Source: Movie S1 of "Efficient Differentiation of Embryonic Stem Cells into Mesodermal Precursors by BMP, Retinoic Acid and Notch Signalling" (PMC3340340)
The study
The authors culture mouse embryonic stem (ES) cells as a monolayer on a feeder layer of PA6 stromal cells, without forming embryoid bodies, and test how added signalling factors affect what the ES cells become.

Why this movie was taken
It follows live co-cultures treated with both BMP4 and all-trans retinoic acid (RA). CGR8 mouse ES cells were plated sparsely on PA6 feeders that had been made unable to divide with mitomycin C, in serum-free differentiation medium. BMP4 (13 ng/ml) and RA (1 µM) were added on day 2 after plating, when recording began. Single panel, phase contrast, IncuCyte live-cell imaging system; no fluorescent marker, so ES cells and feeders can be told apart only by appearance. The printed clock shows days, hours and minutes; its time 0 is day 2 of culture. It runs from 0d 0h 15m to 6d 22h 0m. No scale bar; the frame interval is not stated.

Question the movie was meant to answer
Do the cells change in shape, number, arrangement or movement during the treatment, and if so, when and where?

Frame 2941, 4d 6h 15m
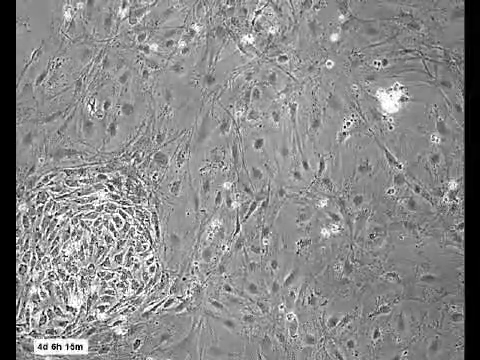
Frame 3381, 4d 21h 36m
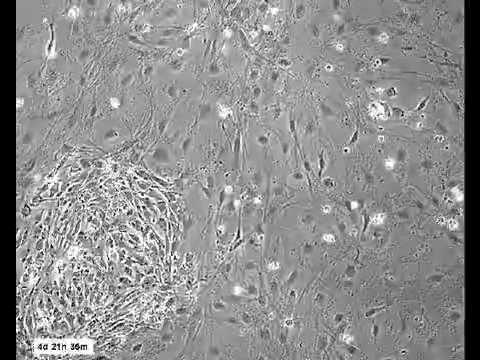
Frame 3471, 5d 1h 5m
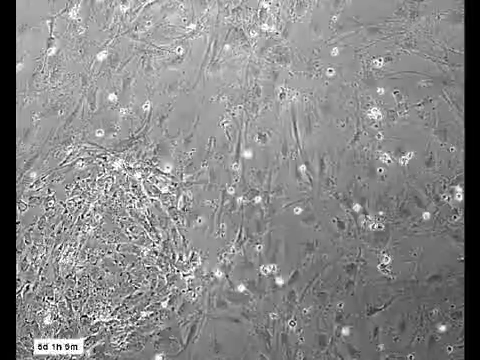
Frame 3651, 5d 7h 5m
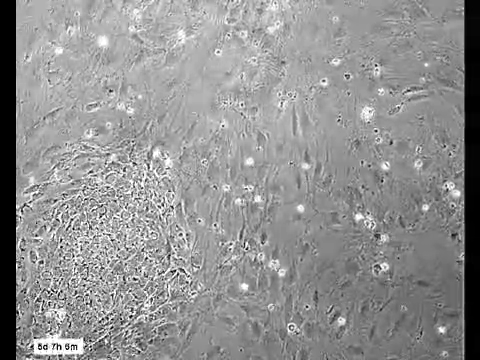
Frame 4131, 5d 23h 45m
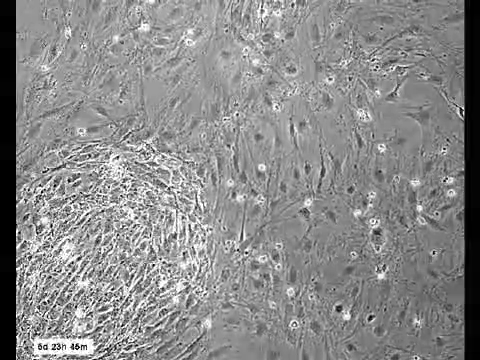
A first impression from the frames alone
Spindle streams collapse, become a cobblestone and stream again within about a day, without scattering. Seen: long aligned cells at 4d 21h 36m; broken, granular outlines at 5d 1h 5m; closely packed short cells at 5d 3h 30m to 5d 8h; parallel streams again by 5d 17h 35m. The colony footprint barely changes and cells stay together. Inference: the cells may hold a reversible, partly mesenchymal shape set by contractility and adhesion rather than a completed transition. The background predicts no such reversal. Caveat: contrast over the whole dish also drops near 5d 1h, so part of the first step is optical.

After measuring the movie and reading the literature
Cell streams blur at likely medium change, then re-form
The sudden change of one stem-cell colony from long streaming cells to a cobblestone look coincides with what appears to be a routine medium change that also alters the lighting and contrast of the whole dish, so it is probably more optical than a reversal of cell identity, although a real flattening of the cells cannot be excluded.

What could not be tested comes first: there is one field and one large colony, no marker, z-stack, sham plate removal or second movie, and interior cells are too small to measure.

The colony really does change its look. At 4d 21h it is a bright mesh of elongated cells; from 5d 1h it is dull and granular, then cobbled; by 5d 16-19h it has parallel streams. The footprint hardly changes at first.

The start coincides with handling. It falls in a 35-min clock gap, loose bright debris is displaced, and the whole-field brightness gradient jumps. The three largest gradient drops in the movie, at 18.0, 67.5 and 121 h, are also the three largest drops in colony contrast, and feeder contrast steps at all three; the next gradient drop is several times smaller. Fig. 3A says 'Renew media every other day', so I infer medium renewals.

How much is optical? Filtering the earlier colony by the loss seen in feeders gives most of the fall: contrast 24.1 against 23.8 observed, coarse texture 6.6 against 6.05. It does not give the lower coherence or the cobbles; simple blur is worse. Two results go against optics alone. The colony interior loses more than its rim, 0.66 against 0.83-0.89, even at matched starting contrast. After the 67.5 h step the gradient returns to its earlier value while colony and right-hand feeder contrast remain low. Thick layers can respond non-linearly in phase contrast, so real flattening or swelling is suggested, not shown.

The claim that streams collapse and return is not established. Orientation agreement drops unusually at the step, but it drops as unusually in the nearly static feeders, and not at all in the colony at 67.5 h. Alignment before was weak (about 0.2); the later streams are more ordered (0.35) and turned by about 20 degrees. The authors already report cells redistributing within colonies and staying together.

I conclude that optics around medium renewal is the likeliest main cause (about 55%), with a real feeding-linked shape response a serious rival (about 38%). A spontaneous reversal of a partly mesenchymal state has no support here. Loss of phase contrast by the liquid surface is known, and reversible cobble/spindle shapes are known in EGF-treated carcinoma cells; neither is this case. By eye, the d5 panel of Fig. 3B falls in a low-contrast period, and d7 is absent, so morphology should be compared at equal times after feeding. A membrane reporter with z-stacks across a sham removal and a real renewal would decide.

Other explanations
1. Real feeding- or handling-induced flattening or swelling, as main or added cause, about 38%. For: interior excess at 121 h lasting at least 8 h; polygonal outlines; a similar granular colony after 67.5 h that outlasts the gradient. Against: no height, volume or membrane data; thick bright layers can lose phase halo non-linearly; feeders change too; after 121 h recovery broadly follows the gradient. UNTESTED: sham plate removal, z-stack.
2. Spontaneous reversible mesenchymal/epithelial change, about 3%. For: spindle look lost and regained without scattering. Against: onset inside one 35-min clock gap together with a whole-field event; similar look after another such event; no marker.
3. Simple defocus, about 4%. For: bright bodies' area 54-60 -> about 44 px and more ring-like. Against: blur drives fine/mid down to 0.73 or 0.40, whereas it rose to 1.61. Focus shift through a thick colony is not excluded.
4. Field jump or splice: unlikely, shift about 1 px.

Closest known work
PMC10082838 (opened at passages), nearest for the favoured cause: curved liquid surface in wells misaligns annulus and phase ring, so phase contrast fails. Same: medium-surface loss of contrast. Differs: position in well, no change over hours after feeding, no colonies. PMC11972447 (abstract only): same effect. PMC6678216 (opened at passages), nearest for the shapes: EGF causes reversible cobble -> circular -> spindle -> cobble in MDA-MB-468 cells. Differs: carcinoma, stained, scattering, slower, opposite order. PMC8915856 (opened at passages): medium change drives mouse ES cells into S-G2-M within hours; no shape result in passages read. Left as new only if rival 1 is right: a feeding-linked spindle/cobblestone cycle in a differentiating ES colony.

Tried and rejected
My first reading that orientation 'largely persists' across the step was withdrawn: against 198 comparisons it is in the lowest 2%, but feeders fall as unusually. Field jump: shift about 1 px. Gaussian defocus: wrong direction. Feeder-derived linear filter: explains most amplitude, not coherence or fine texture. Contrast tied only to the gradient: holds broadly after 121 h, fails after 67.5 h, though the colony was growing. Position rather than depth: row and column terms within error just after the step, but the column term is about 2 SE at 3593. Not run: cell tracking or aspect ratio, because lag-8 pixel correlation falls to 0.25 at the step and cells are a few pixels wide. Searches found no direct precedent.

